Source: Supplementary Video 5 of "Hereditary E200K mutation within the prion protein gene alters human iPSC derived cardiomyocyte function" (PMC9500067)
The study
The authors differentiate human induced pluripotent stem cells (iPSCs) into cardiomyocyte cultures and ask whether the E200K mutation in the prion protein gene PRNP affects the cells. They compare an E200K carrier, three control donors and a Down Syndrome (trisomy 21) donor, plus CRISPR-edited lines.

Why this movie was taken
It is part of the first visual check of the differentiated cultures. It is most likely the Down Syndrome culture (iPSC line DYP0730), the fifth of eight video files; the paper's own numbering (S3 to S5 controls, S6 E200K, S7 Down Syndrome) does not match the file numbers, so a control culture is possible. Single panel, brightfield on a Leica inverted microscope with a colour camera; no fluorescent marker, and no drug treatment is mentioned for this video. Culture age is not stated for the video; most data in the paper are from day 14 of differentiation. No clock or scale bar is visible in the frames shown; frame interval and scale are not given.

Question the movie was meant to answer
Does the culture show spontaneous contractile movement, and if so, where and with what rhythm?

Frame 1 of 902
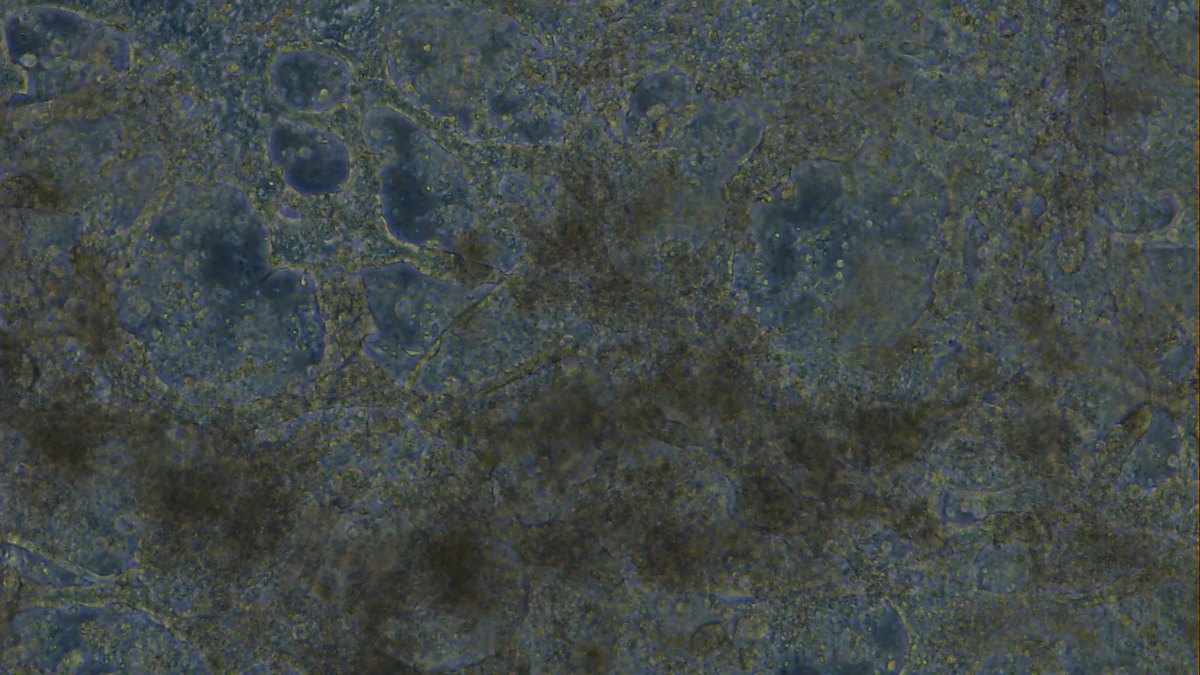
This culture is a sheet of human iPSC-derived cells, expected to contain cardiomyocytes mixed with non-muscle cells such as fibroblast-like stroma. In other work, young iPSC cardiomyocytes pace themselves: pacemaker current and calcium cycling, with too little inward-rectifier potassium current to hold a stable resting potential, bring the membrane to threshold. Calcium entry then triggers release from the sarcoplasmic reticulum, sarcomeres shorten, and gap junctions pass the impulse on, so coupled cells beat together while non-muscle neighbours are merely tugged. The movie asks whether this culture, probably the trisomy 21 line, does so, where and how regularly.

The cells have built a crowded, uneven tissue. They pile into thick clumps and a broad band across the middle and lower field, dense enough to block the transmitted light, while elsewhere they leave thin or perhaps cell-free rounded windows bordered by smooth-edged cords. Those taut-looking borders suggest tissue under tension, which fibroblasts as well as muscle could generate. Individual cells and striations cannot be resolved, and without a marker the cardiomyocytes cannot be identified. The thick band and its connecting cords are plausible places for contractile tissue, but one still frame cannot show whether anything beats or which phase of a beat this is.

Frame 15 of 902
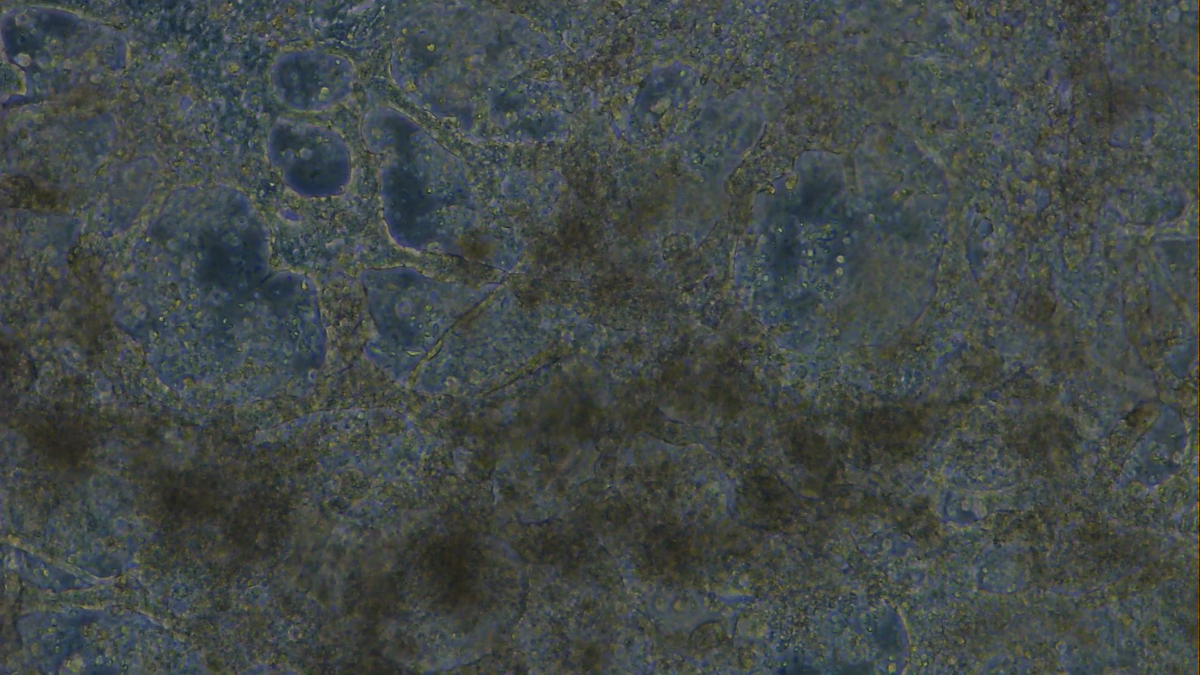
The culture is relaxing from a contraction that was already under way when recording began. Near the right margin, the branched cord, the rounded rim and the cell mass below slide outward and upward, fast at first and then more slowly, until they almost stop. That decelerating course suits stretched matrix and stroma recoiling as coupled cardiomyocytes clear calcium and lengthen. Only the uppermost tissue on the right is still finishing its shortening in the first few frames.

The left flank recoils too, in the opposite direction: the corner window, the large left window and the thick clumps beside it ease outward by about half as much. Two flanks moving apart cannot be the dish sliding under the lens, so the sheet itself is deforming. The dense central band moves only slightly between them.

Cells in the moving regions may be muscle or may simply be towed, because nothing marks the cardiomyocytes. One relaxation without the contraction before it does not establish a rhythm.

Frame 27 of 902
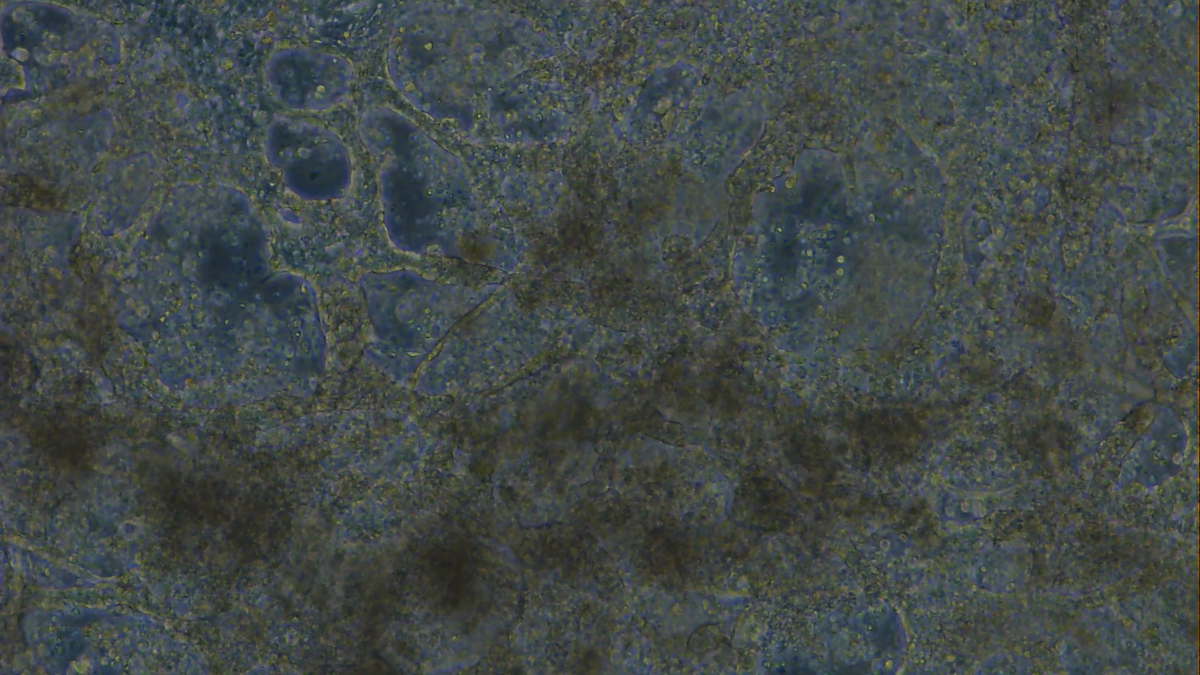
The culture passes through the quietest part of its cycle, and the two flanks are out of step. The right-hand tissue reaches its most outward position around frame 22 and turns there, so it looks still. The upper-left windows and corner window meanwhile travel further outward and upward, which suggests that their tissue is still lengthening after the previous contraction. Neither flank simply waits.

By the end, the far border of the large right window and the small dark clump beyond it have begun to slide inward and downward, and the thick clumps at the left ease inward. These are the first slow movements of a new cycle, although shortening is still weak. Cell outlines around the left clumps also come in and out of focus, so part of the tissue is probably rising or tilting as well.

A lag between right and left would be expected if the impulse reaches the two sides at different times through gap junctions. The lag is visible; its electrical cause is inferred.

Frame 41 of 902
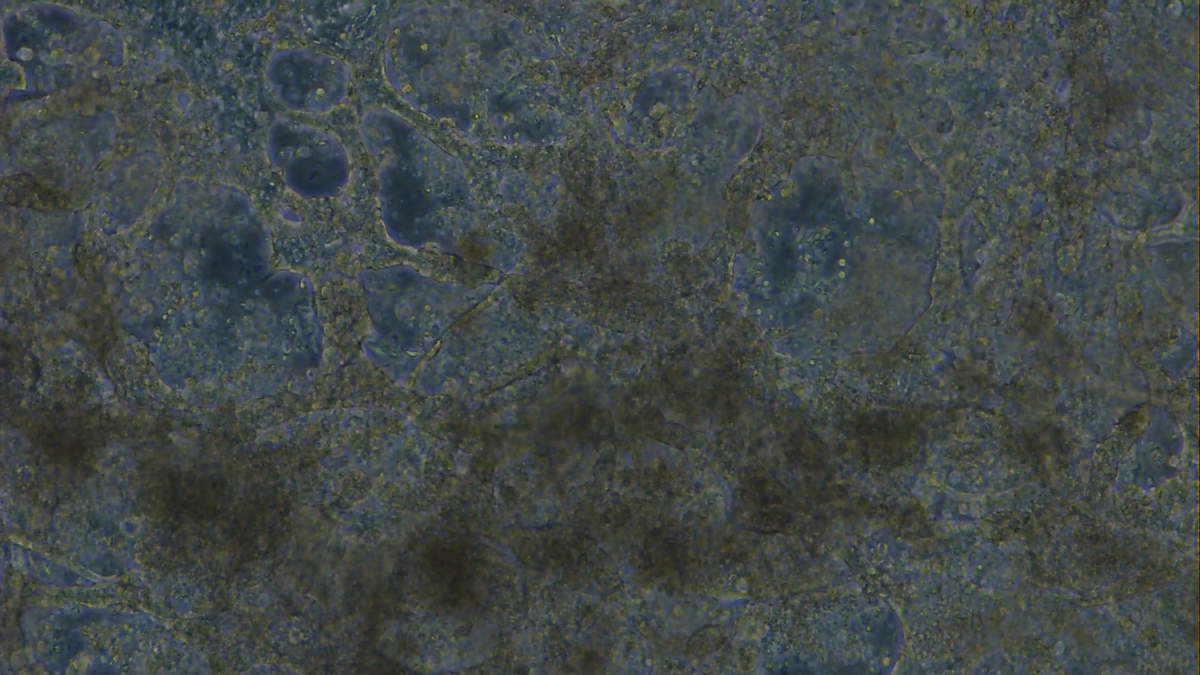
A new contraction begins, and the tissue accelerates into it smoothly. Shortening picks up first in the lower right part of the sheet, around frame 37, then at the lower far border of the large right window, and by frame 41 around the upper-left windows. The far border, the small dark clump and the branched cord are drawn inward and downward, while the corner window and left clumps are drawn inward from the other side. The upper-left windows turn at about frame 32 and start back inward.

The cell mass above the dark clump is still stretched while the tissue below it shortens. That order suggests a front of activation travelling upward: cardiomyocytes already releasing calcium pull on neighbours that have not yet fired, and stretch them. Calcium itself is not shown.

Movement from both flanks toward the middle identifies the inward phase as the contraction. The cells inside the large right window are carried along by several pixels, so they are towed or contractile, not fixed.

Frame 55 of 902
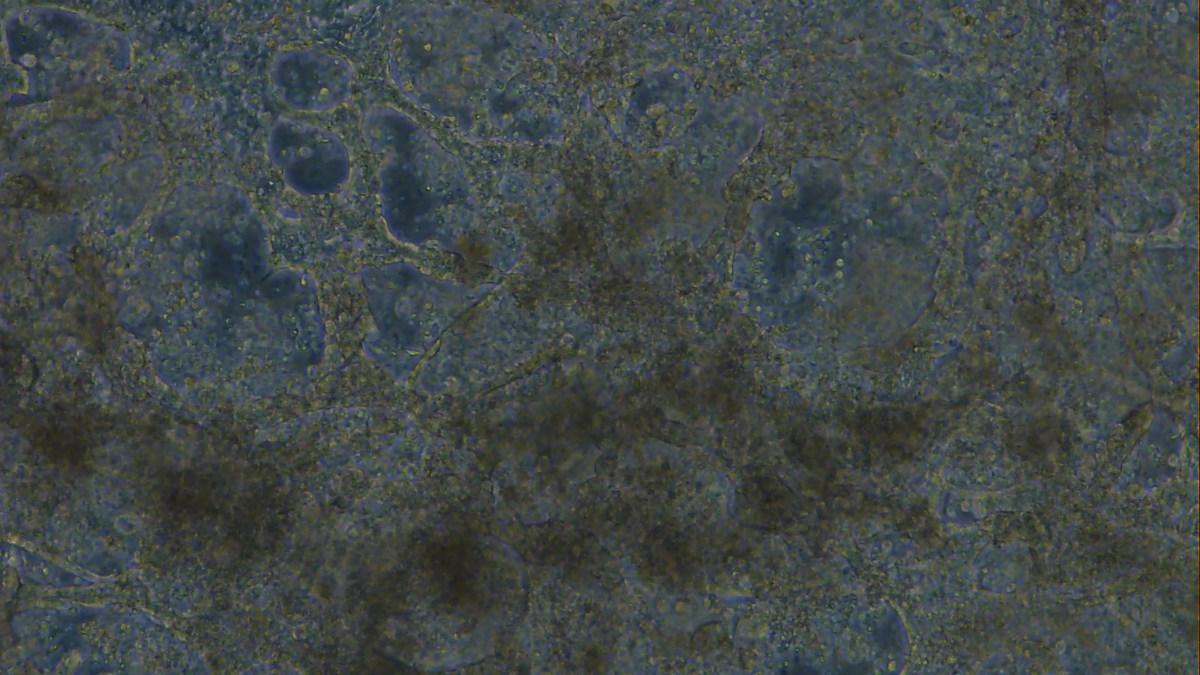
The contraction climbs through the right-hand tissue and then lets go. The mass between the dark clump and the branched cord loses about 9% of its area, most of it within 6 to 8 frames, with its fastest shortening near frame 49. The margin shortens at about the same time and the uppermost tissue near frame 55. The clump, pulled down earlier, now rises and recoils while the cord is still descending, so the two converge. Convergence is strong evidence for local shortening within that mass, probably by cardiomyocytes, and for more than passive towing of the whole sheet.

The cord reaches its most inward point at about frame 51 and begins to return within a few frames; there is no long hold. The corner and upper-left windows continue inward by several pixels.

The dense central band barely changes area, so strong shortening there is not supported, though the impulse could still start in it and spread to both flanks. One contraction and its recoil onset are now seen, which is not yet a rhythm.

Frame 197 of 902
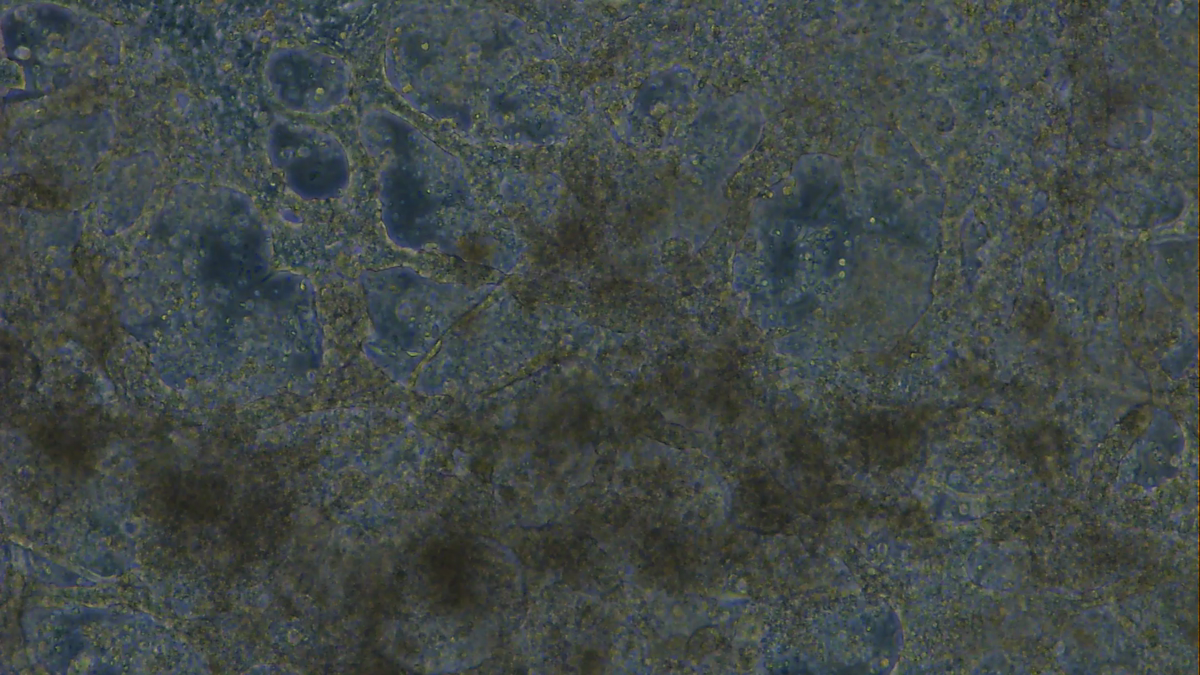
The culture is beating regularly. The branched cord reaches its inward extreme at about frames 51, 103 and 156, and the next contraction is beginning at frame 197, so the cycle is 53 frames. The right-hand mass loses about 9% of its area in every beat, and the tissue plan stays the same, so the deformation is elastic, not migration or remodelling by fibroblasts.

Every beat follows the same order. Shortening starts almost together in the lower right tissue and around the upper-left windows, reaches the right-hand mass 8 to 10 frames after the upper left, and ends along the top edge. Two fronts therefore spread up the flanks, as would happen if a central or lower source fed both sides through gap junctions, or if two coupled sites fired together.

The mass shortens in about 7 frames and re-extends over about 20, as expected if calcium reuptake and elastic recoil limit relaxation; neither is measured. Cells inside the large right window are carried several pixels in each beat. Without a frame interval, the rate per minute cannot be given.

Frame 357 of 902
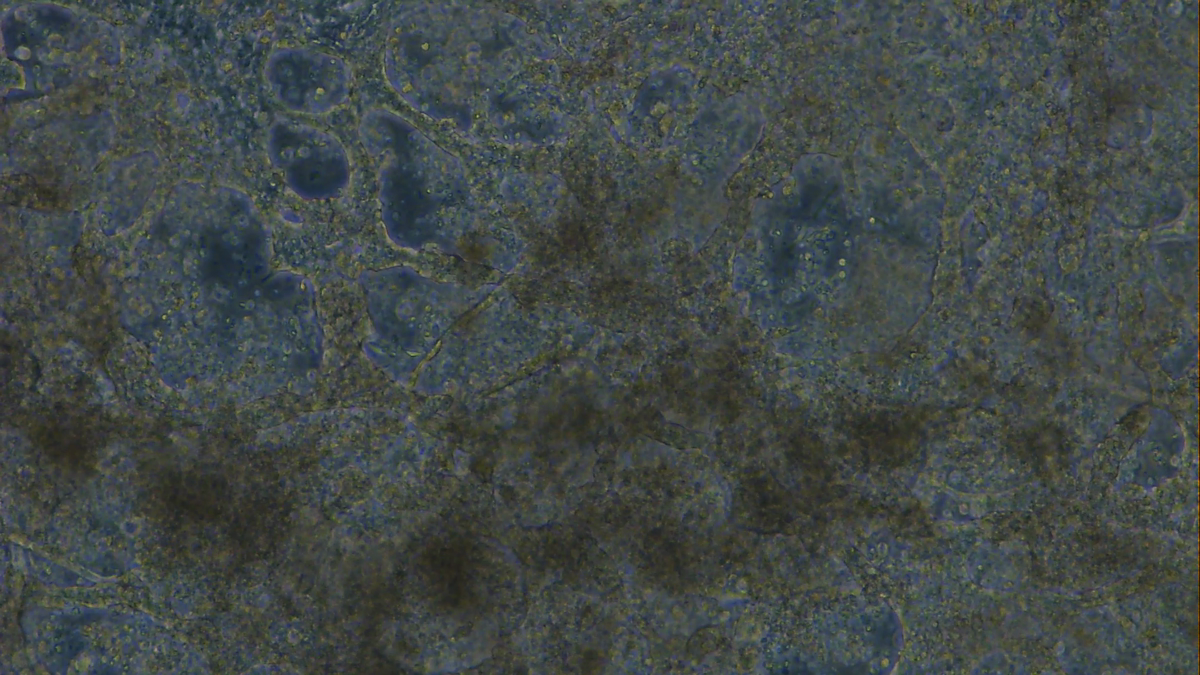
The culture keeps the same beat, order and strength through three more cycles. The cord is most inward at about frames 210, 263 and 316, each 53 frames after the last, and at frame 357 the sheet is again entering a contraction. Such small variation suggests that one source or one fixed circuit sets the pace for the whole field.

Within each beat, the right-hand border and cord are drawn in smoothly over roughly 28 frames and start back at once. The rapid event is local: the mass between clump and cord shortens in 6 to 8 frames, late in that pull, while the dark clump rises toward the descending cord. Tissue ahead of the front is stretched first, which fits cardiomyocytes firing in sequence.

The left flank is fully part of the beat. Tissue around the upper-left windows loses about 6% of its area each time, some 8 to 10 frames before the right-hand mass, so it probably contains cardiomyocytes of its own. Windows, cords and clumps return to place, with no contracture or detachment.

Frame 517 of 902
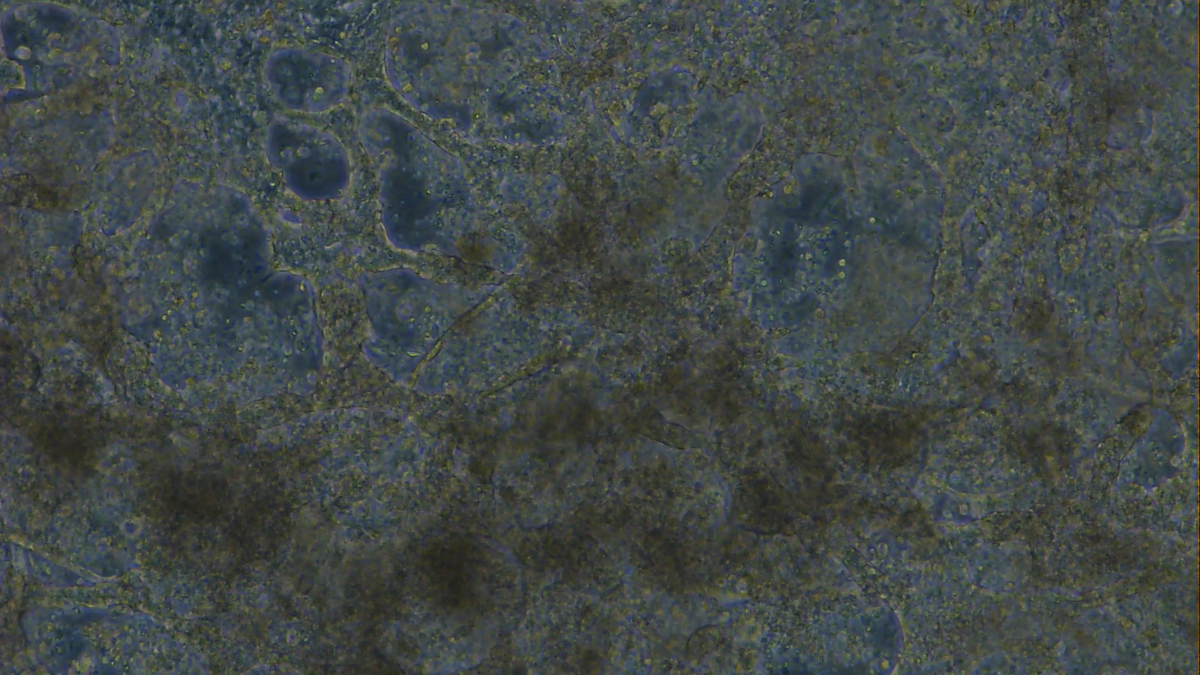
The culture repeats the same beat in the same places. The branched cord is most inward at about frames 369, 423 and 475, and most outward near frames 395, 448 and 501. At frame 517 it is already partly drawn in again, because the next contraction is starting in the lower right tissue and around the upper-left windows. The cycle is still 53 frames, and every beat in the interval is present, so the pacemaker has not skipped.

The right-hand mass again loses about 9% of its area in 6 to 8 frames, as the dark clump rises toward the cord. After the last of these beats, however, that mass re-extends more slowly, taking about 34 frames where it had taken 20 to 24. The cause is not visible: calcium could be cleared more slowly there, or neighbouring tissue could be pulling less strongly to stretch it.

Both flanks remain coupled with the same lag, the upper left about 8 frames ahead of the right-hand mass. Windows, clumps and cords keep their plan.

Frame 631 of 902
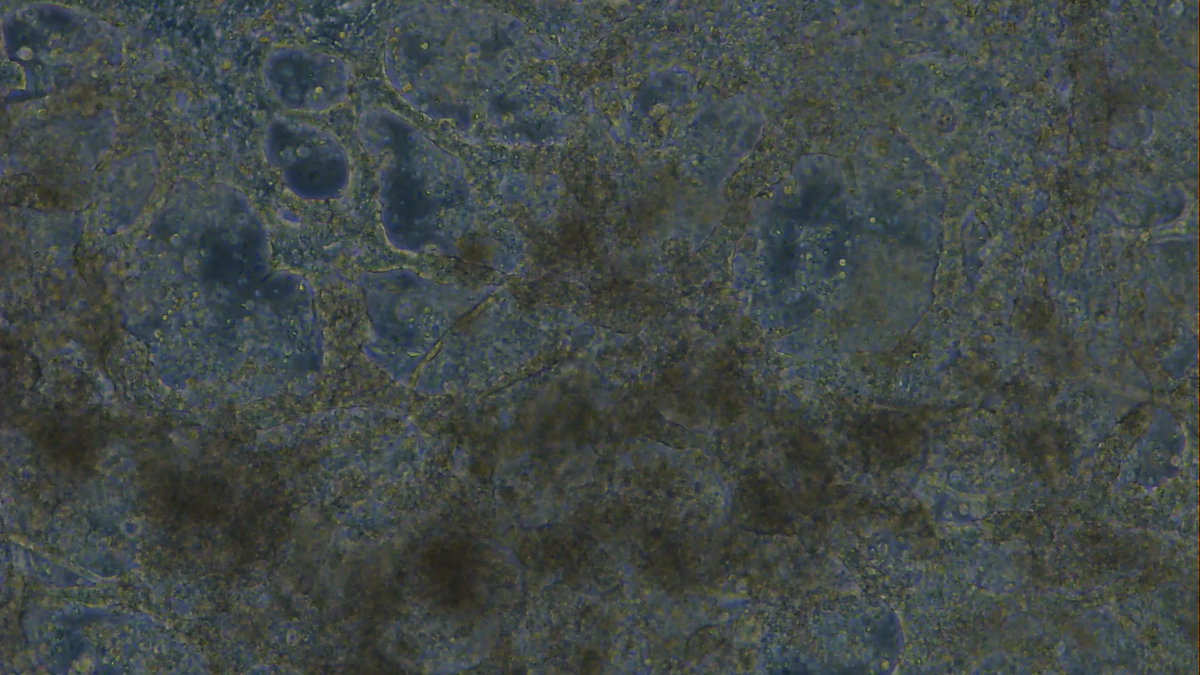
The culture beats on, but its rhythm slows. The cord is most inward at about frames 531 and 589, so the cycle has lengthened from 53 to about 57 to 58 frames. It swings outward near frame 616 and at frame 631 is already being drawn in by the next contraction. No beat is missed.

The right-hand mass now loses about 8% of its area per beat, where it had lost more than 9%, and lags the upper left by about 10 to 12 frames, slightly more than before. The lower right tissue, which had led the upper left by about 4 frames, has lost most of that lead. Slower pacing with a growing delay on the right could mean that the impulse travels more slowly along its usual route, or that the site driving the right flank is slowing. Cooling or a change in the medium could do either; the movie does not report which.

Both flanks still contract in every cycle. Windows, clumps and cords return to place, so the weaker stroke is not detachment or contracture.

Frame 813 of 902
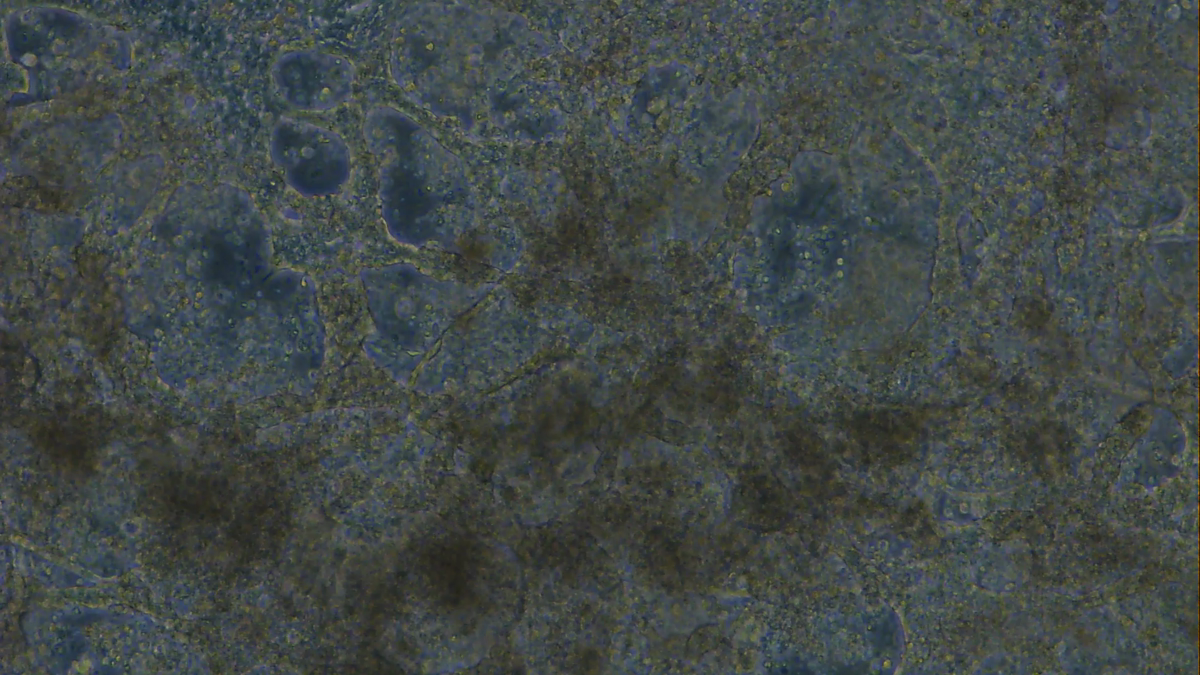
The culture changes the order in which its tissue contracts. The beat that peaks on the right near frame 648 still follows the old pattern. In the next one, the upper-left tissue shortens early, only 50 frames after its previous contraction, while the usual early shortening of the lower right tissue is weak or absent. Shortening instead sweeps from the upper-left corner across the top and reaches the right-hand mass about 30 frames later. The cord is therefore most inward at frame 713, after 65 frames, and at 771, after 58. The upper left now leads by 30 to 40 frames where it had led by 8 to 14, and the right flank is pulled more directly sideways.

Probably the route or site that drove the right flank from below failed, and a pacemaker nearer the upper left took over. Such pacemaker translocations are known in stem-cell cardiomyocyte cultures [PMC8920264]. A reentrant wave switching to a longer path would look similar.

At frame 813 the upper-left windows are almost fully inward while the right flank is only beginning, so one field holds two phases of the beat.

